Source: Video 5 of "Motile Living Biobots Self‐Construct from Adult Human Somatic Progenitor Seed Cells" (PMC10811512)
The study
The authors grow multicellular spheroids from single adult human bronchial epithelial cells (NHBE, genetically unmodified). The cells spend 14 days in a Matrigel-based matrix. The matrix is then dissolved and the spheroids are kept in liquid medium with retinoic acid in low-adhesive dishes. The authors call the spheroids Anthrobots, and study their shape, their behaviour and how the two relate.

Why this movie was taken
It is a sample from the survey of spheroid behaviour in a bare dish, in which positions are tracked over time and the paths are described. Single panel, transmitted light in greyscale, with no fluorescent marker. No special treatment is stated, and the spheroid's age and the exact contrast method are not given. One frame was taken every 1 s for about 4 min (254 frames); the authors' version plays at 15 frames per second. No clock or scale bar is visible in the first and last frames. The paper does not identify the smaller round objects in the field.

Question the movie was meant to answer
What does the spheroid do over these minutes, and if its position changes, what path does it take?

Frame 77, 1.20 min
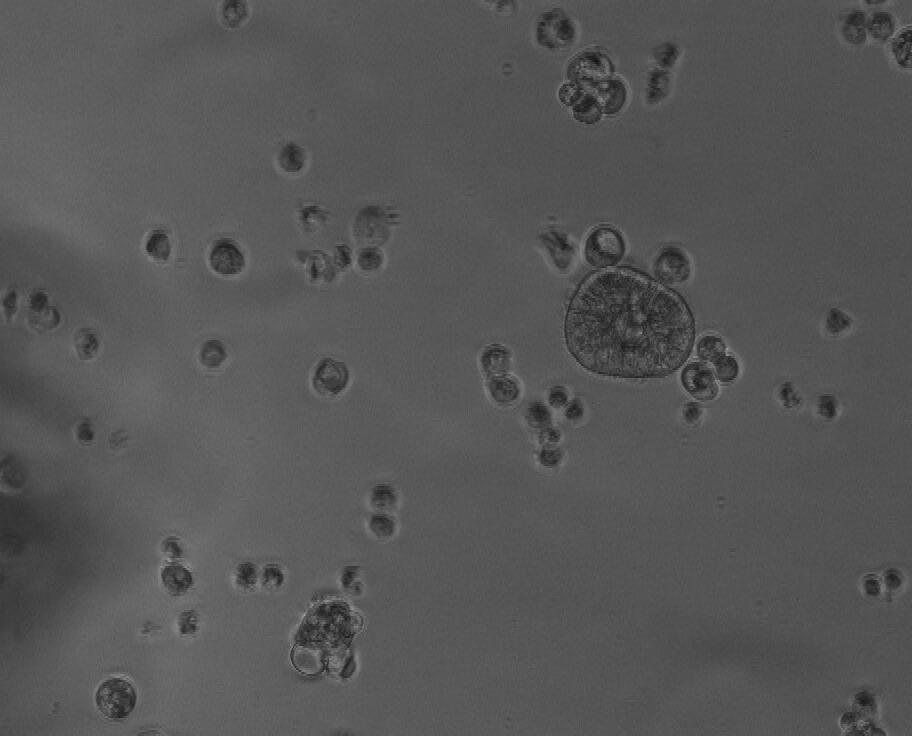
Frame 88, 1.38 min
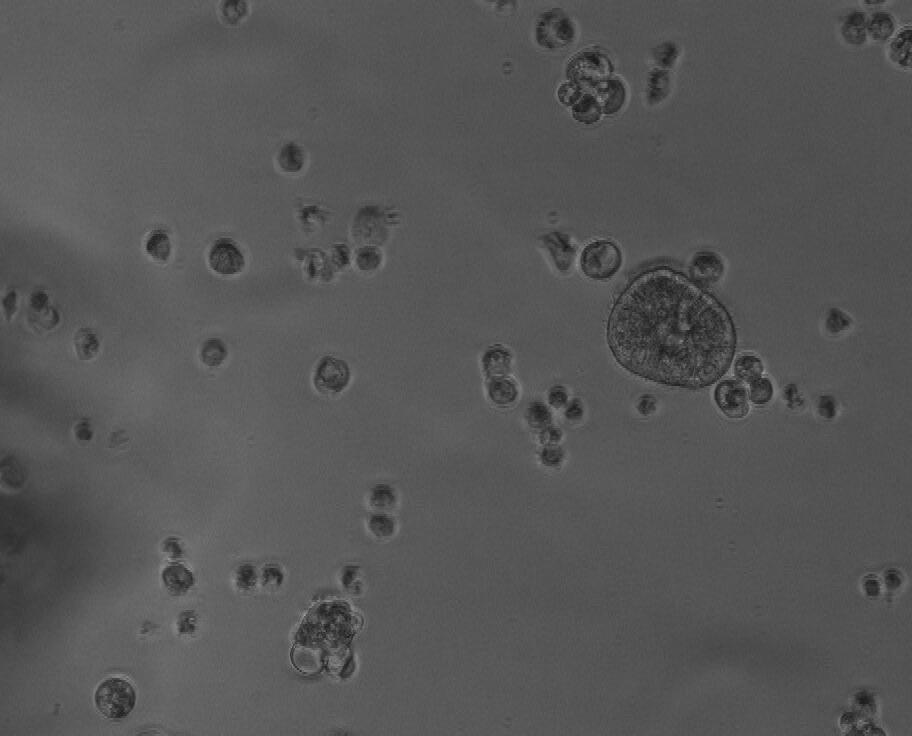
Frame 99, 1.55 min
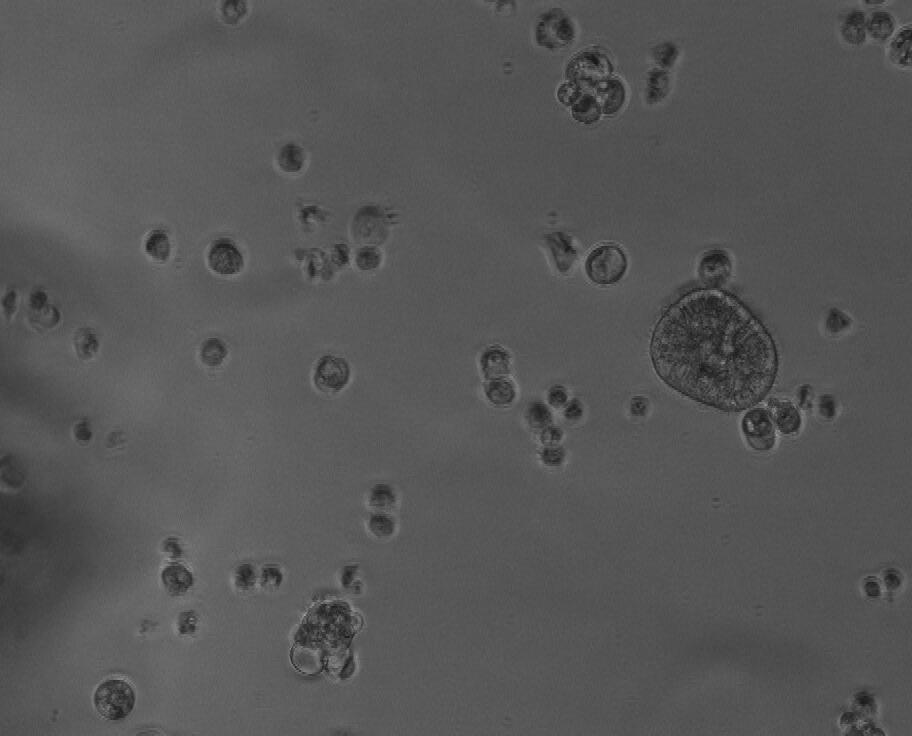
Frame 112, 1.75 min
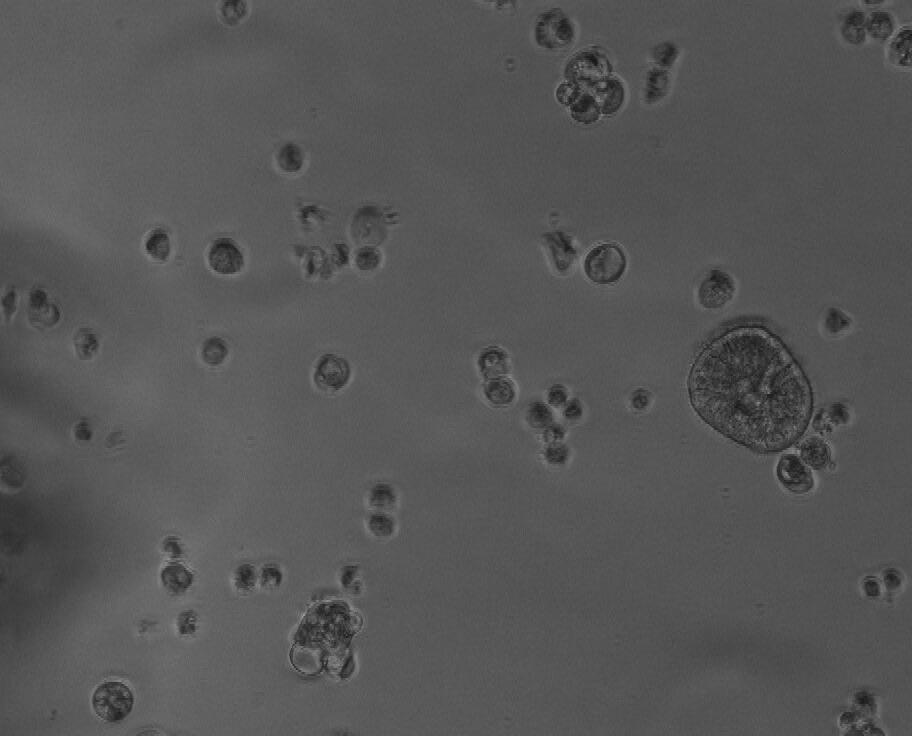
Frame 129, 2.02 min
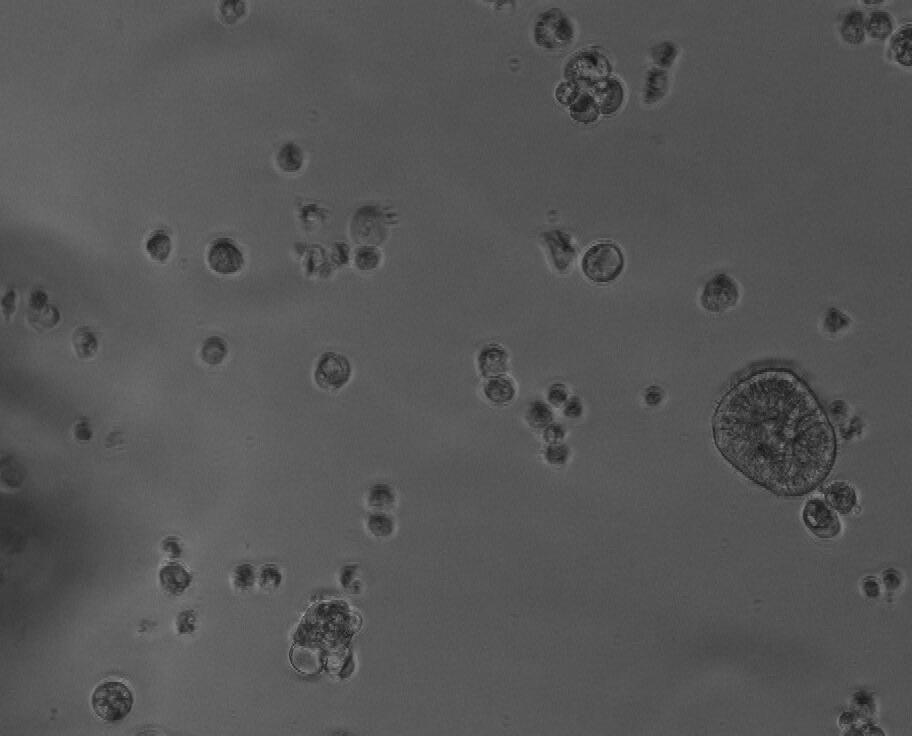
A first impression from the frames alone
The body turns first and the path follows, suggesting steering by an off-centre load. Frames and notes: the flattened side and interior rotate about 40 degrees from 1.05 to 1.75 min, while the path bends by a similar amount several seconds later. The three-cell cluster sits on the flattened-side shoulder throughout. Inference: the thrust axis may be fixed in the body by ciliary arrangement, and an external load reorients it. An apparent curved path type could then come from debris instead of anatomy, which matters when sorting Anthrobots by trajectory. Uneven beating remains an alternative.

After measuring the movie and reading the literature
Debris deflects a spheroid; steering by load unproven
One swimming ball of human airway cells turned about 40 degrees while pushing loose cells and its path bent with it, but body and path had no dependable order, and which side the load was on matched the turning direction in only 3 of 8 clear turns.

The question was whether this Anthrobot turns its body first and its path second because a cluster of cells is lodged off-centre at its front. Two limits come first: there is one spheroid, and the deciding experiment, adding and removing a load on a spheroid with mapped cilia, cannot be done on a movie.

The turn is real. Interior texture shows a clockwise rotation of nearly 40 degrees between frames 67 and 112, the same from several reference frames. The path swings about 45 degrees. Background debris barely moves.

The order is not dependable. In the main turn the path trails by about 9 s at first and by about nothing at three quarters. In the earlier encounter the path deflects first and the body follows 9-10 s later. So one of two episodes goes each way, and planted lags show that the observed 3 s cannot be told from zero. The first reader's refutation condition is met.

Part of the inference survives. In the third of frames with the least front load, heading keeps within 5 degrees of its opening angle to the body in 92% of frames, against 51% and 13% at mid and high load. Load also goes with slower travel. The simplest reading is travel fixed in the body and deflected by contact. Against it, nearly all low-load frames precede the large turn and include those defining the reference angle, and heading changes 1.28 times as much as the body.

The steering rule does not survive. The turn starts soon after the cluster is met, in the predicted direction, but the cluster then keeps its place while the body turns back, forward again and nearly stops. Load side matches turn direction in 3 of 8 clear turns. A strong effect would have been detected; a weak one might not. Other cells roll along the opposite shoulder, so the cluster is never an isolated load. Changing ciliary beat is untested.

The worry about sorting by path type is not borne out here. With my version of the paper's indices, 15 of 15 results remain linear-like, though straightness drops in places.

None of four other movies can repeat the test; looping in nearly debris-free dishes shows that a load is not needed for curvature.

The paper calls this a linear mover, ties path type to ciliary asymmetry, names collisions as a likely cause of type changes and tracks bot rotation in scratches. AggreBots relates curvature to tissue make-up. Deflection by debris is a modest, expected new instance in one spheroid.

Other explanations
1. Off-centre cluster as steering load (first reader; about 15% as main cause).
For: turning starts within seconds of contact, speed falls from 5.9 to 3.9 px/frame, and drag at front right predicts the clockwise turning of frames 67-112.
Against: load side matches turn direction in 5 of 10 windows, and 3 of 8 with turning of at least 0.2 deg/frame. With the cluster in place rotation is -0.89 (113-121), +1.15 (122-133) and -0.20 deg/frame (134-155), the last with the load furthest from the travel axis of those three. Side of load against turn rate: r 0.03 (shift p 0.31) for a 60-deg front, 0.23 (p 0.13) for 45 deg, -0.20 (p 0.93) for 90 deg. A planted effect as large as the residual was detected in 100% of trials, 0.6 in 64%, 0.3 in 18%: weak steering is not excluded. The false-alarm rate of this test is 11% against a nominal 5%, so the shift p values are optimistic. The load map weighs all touching objects equally.

2. Uneven or changing ciliary beat (about 30% as main or joint cause; overlaps with others).
For: spheroids loop in nearly debris-free dishes.
Against: this one ran straight while lightly loaded in frames 1-28. Untested: cilia are not resolved at 1 frame/s.

3. Drift or tracking artefact (<3%). Against: debris nearly static, references agree.

4. Substrate contact or tilt (about 10%). For: correlation with early references falls to about 0.83 late on. Untested.

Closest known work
Nearest opened: PMC10811512 (source): same spheroids, path types tied to ciliary asymmetry, collisions named as the likely reason for some type changes. Left as new: a measured within-movie link between front load and deviation of heading from the body axis, in one spheroid.
PMC12467051 (AggreBots, passages opened): airway ciliated bots; rotation, speed and path curvature measured; curvature related to ciliated coverage and tissue make-up. Same link of body to path; differs because parts are fused tissue, not loose debris.
Seen only as search listings, not opened: PMC11888266 (AggreBots preprint), PMC5604384 (bacteria-driven beads), PMC12787454 (micromotor shape and path), PMC6197291 (load on a single tracheal cilium).

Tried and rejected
A fixed body-before-path lag: rejected by the reversed order in 1 of 2 episodes and by planted lags. Off-centre steering: 3 of 8 clear turns agree. Change of movement type: 0 of 15 index results look curvilinear or circular; my sampling may differ from the authors'.
Methods discarded: chained tracker slipped, replaced; checks used a body centre about 17 px off, corrected; the first load map absorbed the cluster into its background. Heading after about frame 160 is unused because the frame edge cuts the spheroid. Net/path straightness in a check exceeds 1 in one window and is unused. Tracks in a check include jitter of nearly still objects; only visible loops are relied on.

